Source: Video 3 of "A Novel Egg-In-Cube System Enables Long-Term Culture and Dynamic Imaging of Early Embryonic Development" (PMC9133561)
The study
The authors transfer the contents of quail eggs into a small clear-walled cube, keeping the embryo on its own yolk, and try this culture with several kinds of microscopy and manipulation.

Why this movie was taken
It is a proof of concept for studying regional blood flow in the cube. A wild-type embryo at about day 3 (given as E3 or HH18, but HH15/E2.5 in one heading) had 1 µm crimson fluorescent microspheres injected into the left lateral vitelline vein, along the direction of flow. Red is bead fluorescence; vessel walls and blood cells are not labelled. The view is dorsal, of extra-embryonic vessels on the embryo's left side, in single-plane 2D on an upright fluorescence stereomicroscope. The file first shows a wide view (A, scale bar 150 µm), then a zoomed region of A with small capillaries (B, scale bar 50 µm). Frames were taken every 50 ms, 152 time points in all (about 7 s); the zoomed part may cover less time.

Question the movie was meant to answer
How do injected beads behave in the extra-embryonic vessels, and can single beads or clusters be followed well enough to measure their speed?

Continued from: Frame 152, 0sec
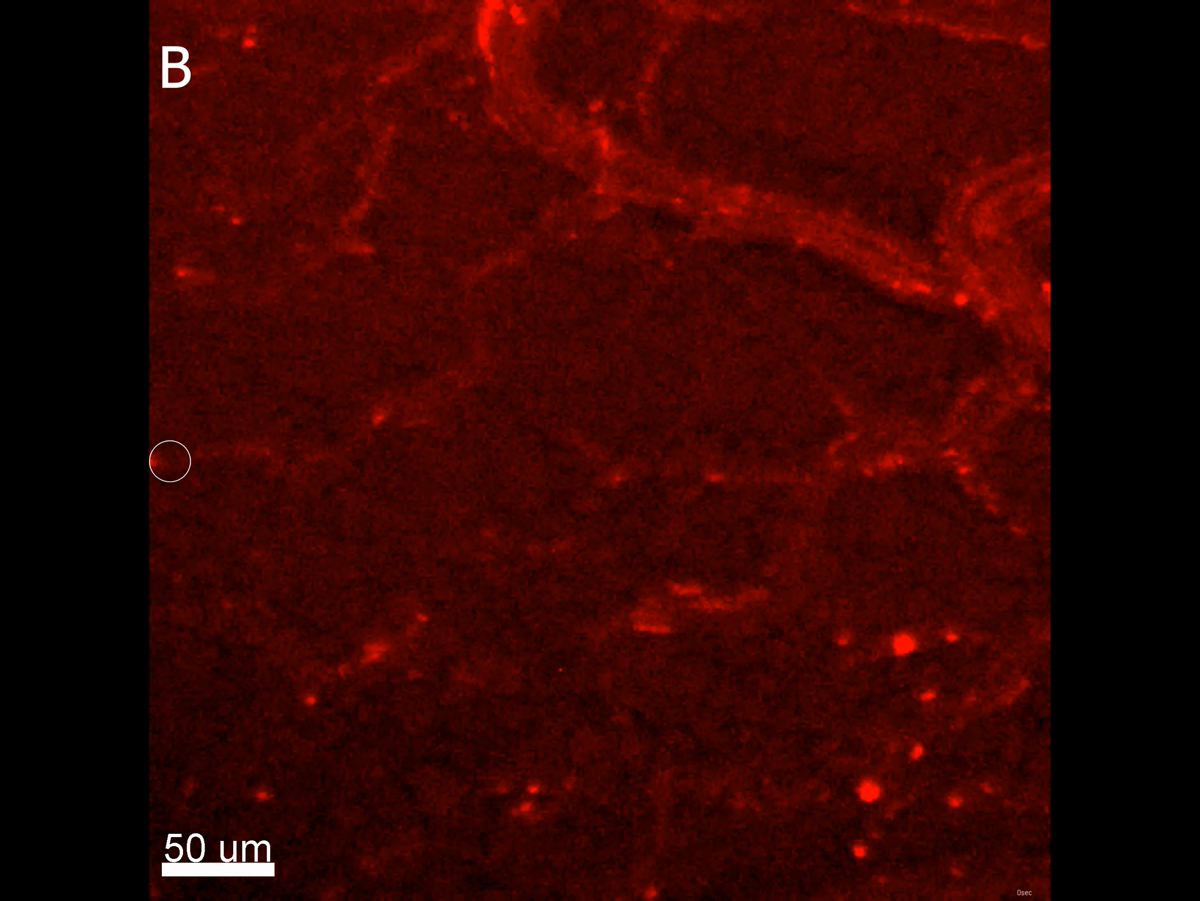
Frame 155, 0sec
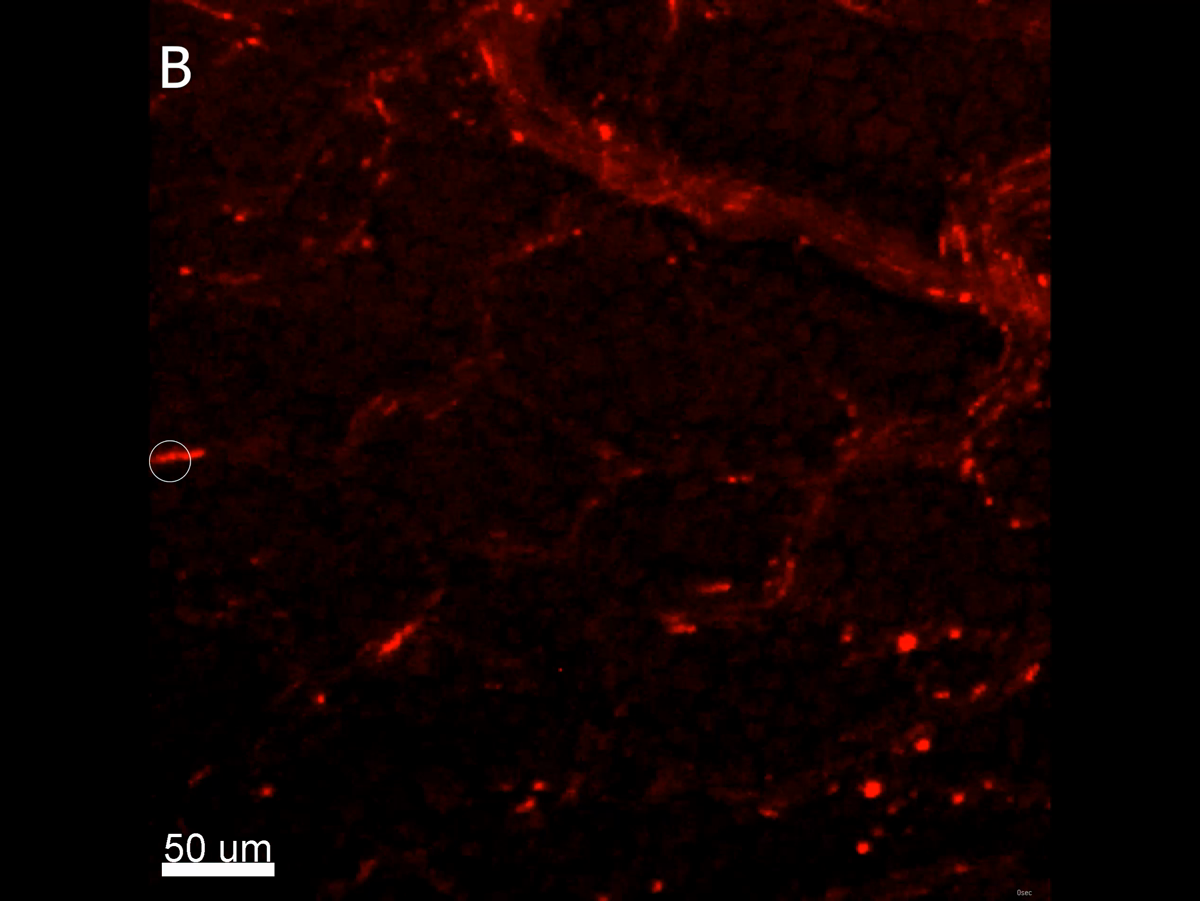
The capillary bed is carrying blood inward from the edge of the field, toward the wide junction. The circled bead, a dot at the field's edge before, is now a streak about 20 µm long reaching past the circle along the faint capillary path. The two successive images are 50 ms apart, and the same bead advances about 17 µm between them in the wide view, so it moves at roughly 0.35-0.45 mm/s, near my earlier capillary estimates. Two short streaks in the middle of the bed also lie about 13 µm farther the same way, supporting drainage, although similar beads could have replaced them.

The two brightest spots shift only 1-2 µm while these beads move, so they are probably stuck clusters or beads taken up by cells. A compact spot on the bead-filled vessel's wall near the junction also stays.

A curving capillary toward the junction is now traced by beads. Tissue glow falls as beads sharpen, so focus or exposure probably revealed it rather than new perfusion.

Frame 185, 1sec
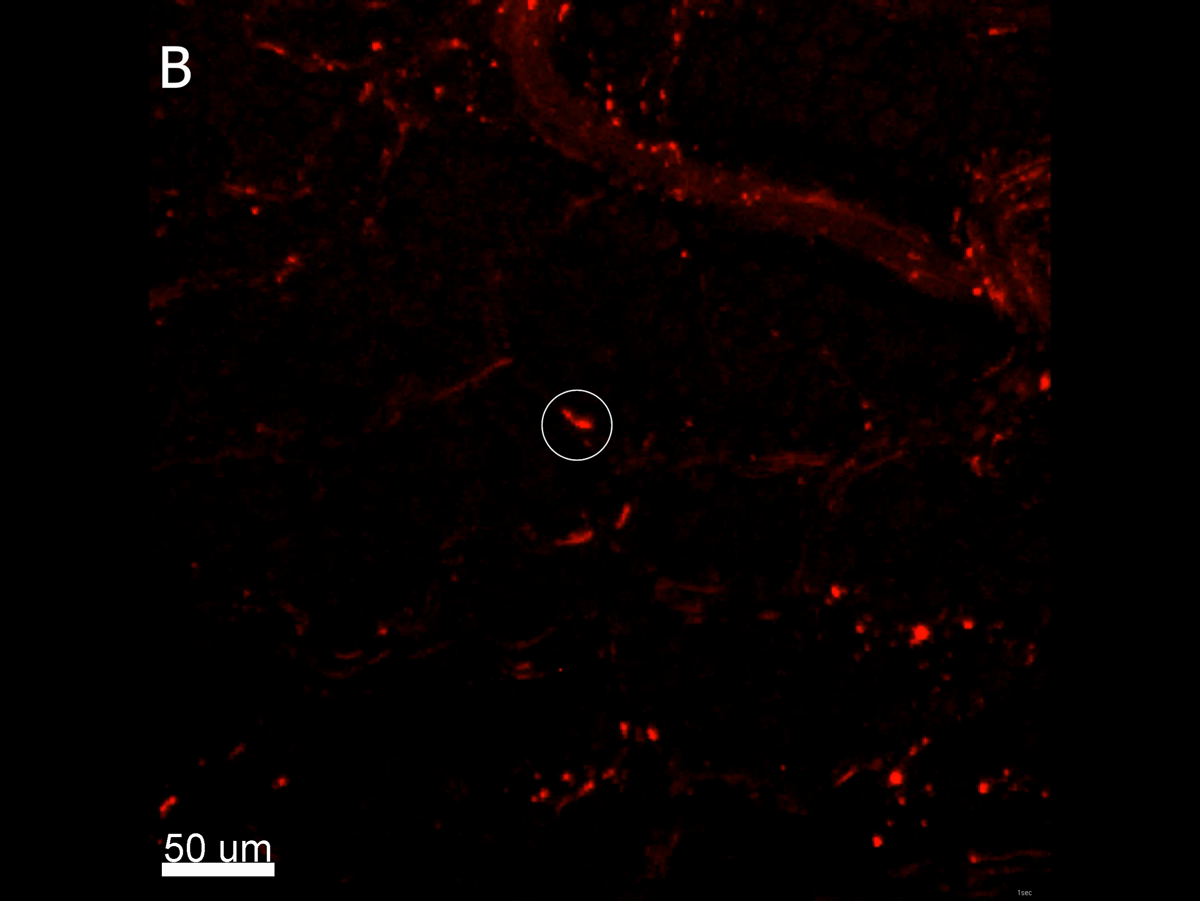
The capillary bed carries the circled bead or cluster inward along a curving route, repeating at higher magnification the drainage seen in the wide view. The bead follows about 200 µm of path: it crosses the bed, climbs the capillary where a faint trace remains, passes a fork with a fine channel aimed straight at the bead-filled vessel, then bends toward the wide junction. It has not reached either vessel yet.

Its progress is uneven: about 0.4-0.6 mm/s at first, falling to about 0.2 mm/s as it nears the fork, then 0.3-0.4 mm/s. The mean is about 0.4 mm/s over 0.5 s. Resistance or flow-splitting at the fork could slow it, as could the pulse. Its streak shortens as tissue glow falls, yet the distance it covers between images does not alternate with the glow, so streak length reflects exposure more than speed.

The two brightest arrested spots and the wall spot drift 5-12 µm in much the same direction, so tissue motion slightly inflates the bead's travel.

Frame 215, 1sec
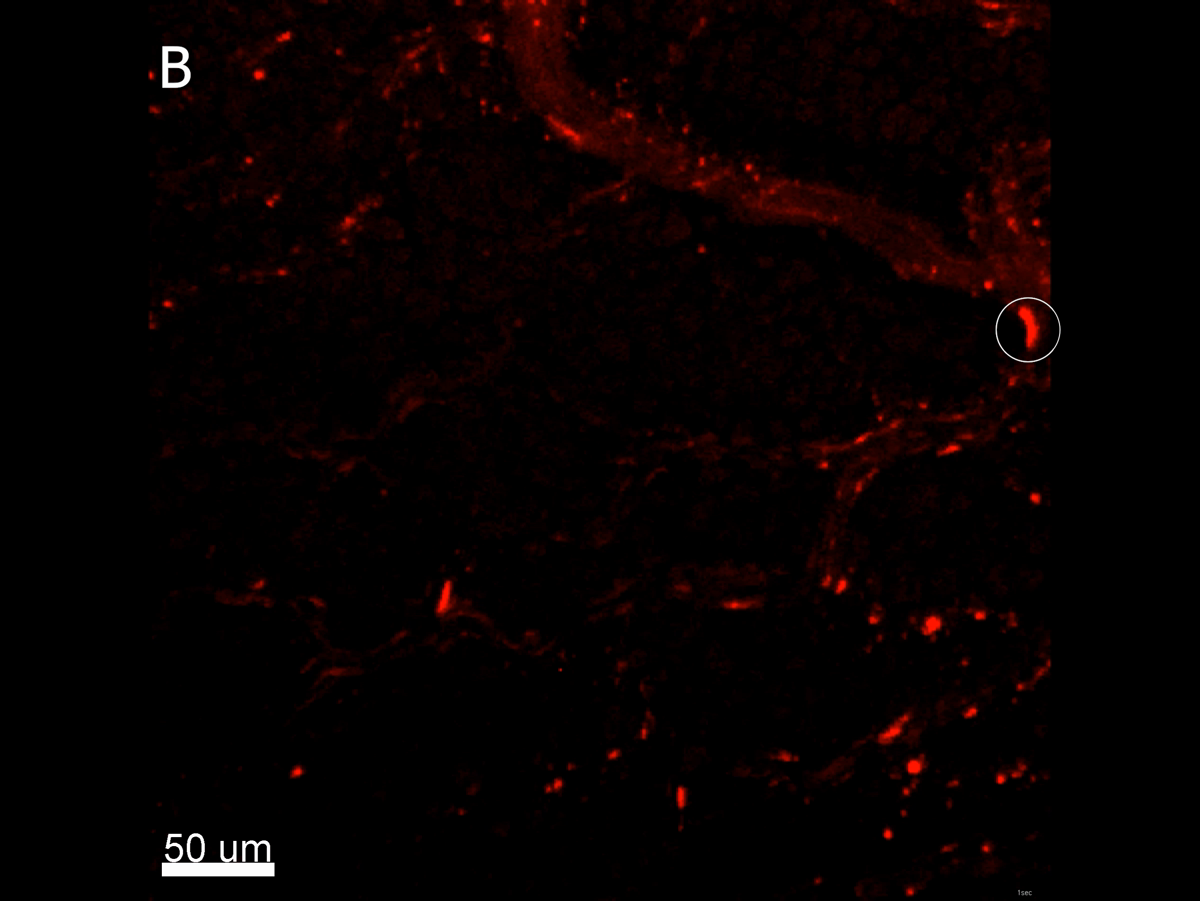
The capillary bed now delivers the circled bead or cluster to the edge of the wide junction, so drainage toward the larger vessels is directly followed here. The bead crosses the mesh, passes a confluence with a capillary joining from the side, and turns sharply toward the junction, covering about 220 µm in 0.5 s. It moves at roughly 0.3 mm/s in the fine channel, picks up speed as it nears the confluence and then runs at about 0.4-0.7 mm/s. Merging flows probably add more volume than the channel's width can offset.

A second bead climbs the joining capillary into the same stretch but then moves at only about 0.1-0.2 mm/s as the circled one overtakes it. It probably rides the slow layer near the wall, or lies in a parallel channel. Another bead appears to trail along the circled bead's route, suggesting a steady path.

Arrested spots drift only 5-10 µm, so tissue motion explains little of this travel. The bead-filled vessel beside the mesh is the loop's outer arm, which carried a bead group toward this same junction late in the wide view.

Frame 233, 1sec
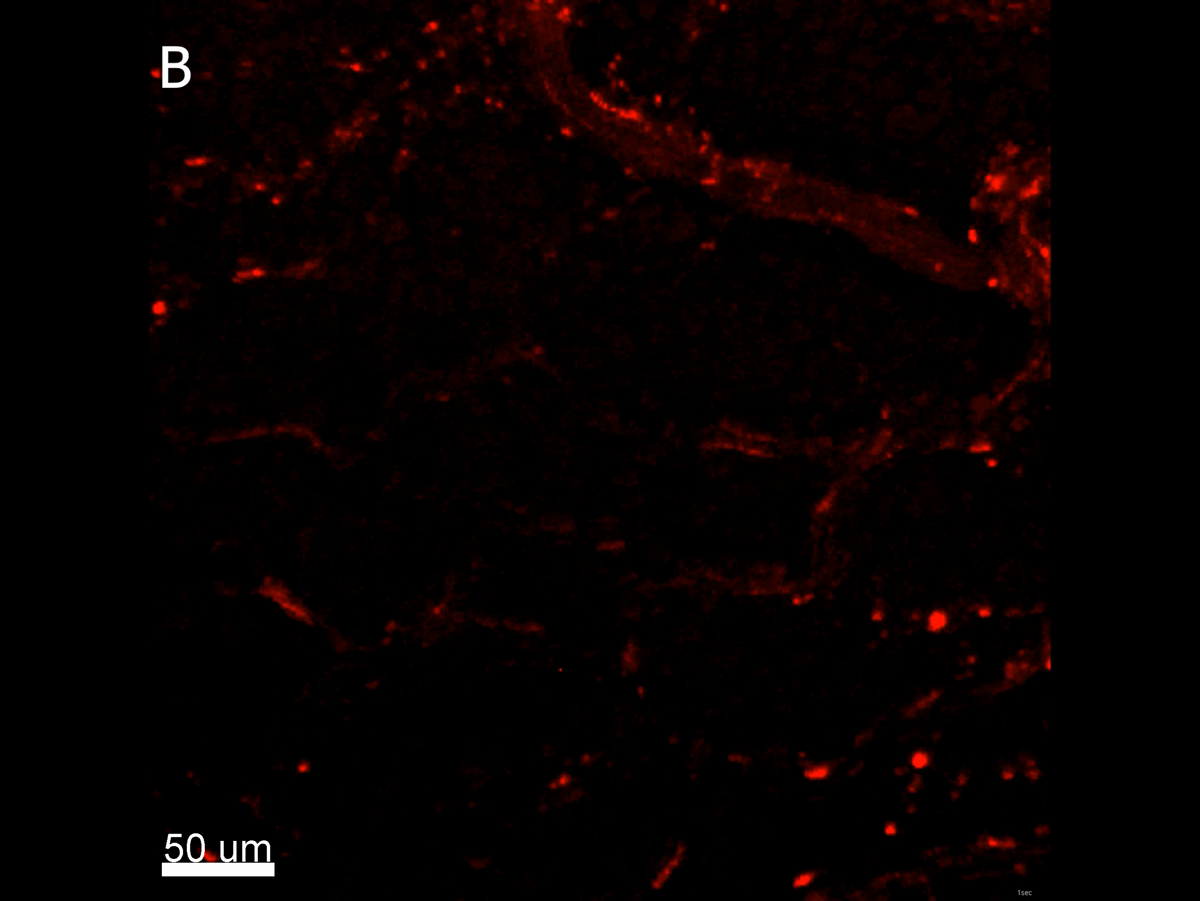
The wide junction passes the circled bead or cluster on into the broad neighbouring vessel, the loop's narrow arm, completing its path out of the capillary bed. It crosses the bead-filled vessel's mouth, slows to about 0.2 mm/s at the corner between the two vessels, then follows the broad vessel's margin to the edge of the field after about 90 µm, averaging roughly 0.35 mm/s. Slow flow at the corner probably delayed it there. It appears as a column of dots, so it may be a loose clump, or similar wall beads, which remain at the corner afterwards, may have been mistaken for it.

A bead also appears at the bead-filled vessel's wall, then about 17 µm away down a fine capillary toward the mesh. If it is one bead, that vessel feeds the bed here. Within the bead-filled vessel, a bright group of beads slides toward the junction at about 0.3 mm/s, so the vessel sends blood both to the junction and probably, through this capillary, back into the mesh.

Arrested spots drift only 2-3 µm.

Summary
The yolk-sac circulation of this day-3 quail embryo carries passive beads through a wide trunk, side branches and a fine plexus. Throughout the wide view (0–7 s), trunk beads follow smooth, laminar streamlines that part around two tissue islands and rejoin. A clump at 5 s shows the trunk running from the small-island side toward the bend, and beads in the oblique and side branches move toward the trunk, so it is probably a collecting vein. Clusters at 1, 2–3 and 6 s climb the loop's narrow arm toward the oblique branch, and at 7 s a bead group runs through the outer arm into the loop's corner, so the loop acts as a bypass; other vessels carry beads away from it. Vessel routes do not visibly change. Streak length and tissue glow often alternate from frame to frame, so exposure or focus explains most apparent surges; a heartbeat pulse is not established. Arrested spots and both islands drift steadily by some 70–90 µm over 7 s.

The close-up (0–1 s on the restarted clock) replays about 1.7–3 s of the wide view. A circled bead or cluster crosses the capillary mesh, speeds up near a confluence, reaches the junction and probably passes into the loop's narrow arm. In the wide view it continues to the oblique branch.

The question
The movie answers this partly. Injected beads move passively with blood, in crowded streams in the trunk and as separable dots or streaks in capillaries. Some bright spots stay with the tissue and are probably stuck.

Single beads or clusters can be followed in the fine network: the circled one moves at roughly 0.2–0.7 mm/s, about 0.4–0.5 mm/s on average, and those at 1 and 6 s at about 0.4–0.6 mm/s. In the trunk only large clumps can be followed, at about 2–3 mm/s in the stream and 0.4–0.9 mm/s along an island's wall. Chick yolk-sac vessels at similar stages have time-averaged means up to about 1 mm/s (PMC4019654), so the trunk speeds are plausible as fast-lane values. The clock agrees with 50 ms frames; accurate speeds still need correction for tissue motion and fixed exposure.

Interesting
1. The smaller trunk island stays bead-free in most frames (clear at 0 and 7 s, veiled at times), and streamlines bend around it. It could be an intussusceptive pillar, which in chick chorioallantoic vessels lie mostly near bifurcations (PMC2911408), or a remnant of fused vessels. Confidence: moderate that it is tissue, low on origin. Test: endothelial labelling, confocal stacks and time-lapse over hours.

2. Several compact spots remain fixed to tissue while nearby beads move (0–7 s, and in the close-up). Beads may be lodged in capillaries, or taken up by endothelium or macrophages. Confidence: high for arrest of the brightest spots, low for uptake. Test: QH1 and macrophage staining, high-resolution imaging, and beads with different coatings.

3. The loop's corner receives blood from the outer arm and the capillary bed and sends it up the narrow arm and away along other vessels, while a possible bead leaves the outer arm toward the mesh. In the close-up the circled bead also overtakes another. Unequal flow across such parallel routes could bias which capillaries persist. Confidence: high for the bypass direction, moderate for unequal speeds, low for the side capillary and for remodelling. Test: faster imaging with ECG-style gating, then follow the same capillaries for a day.

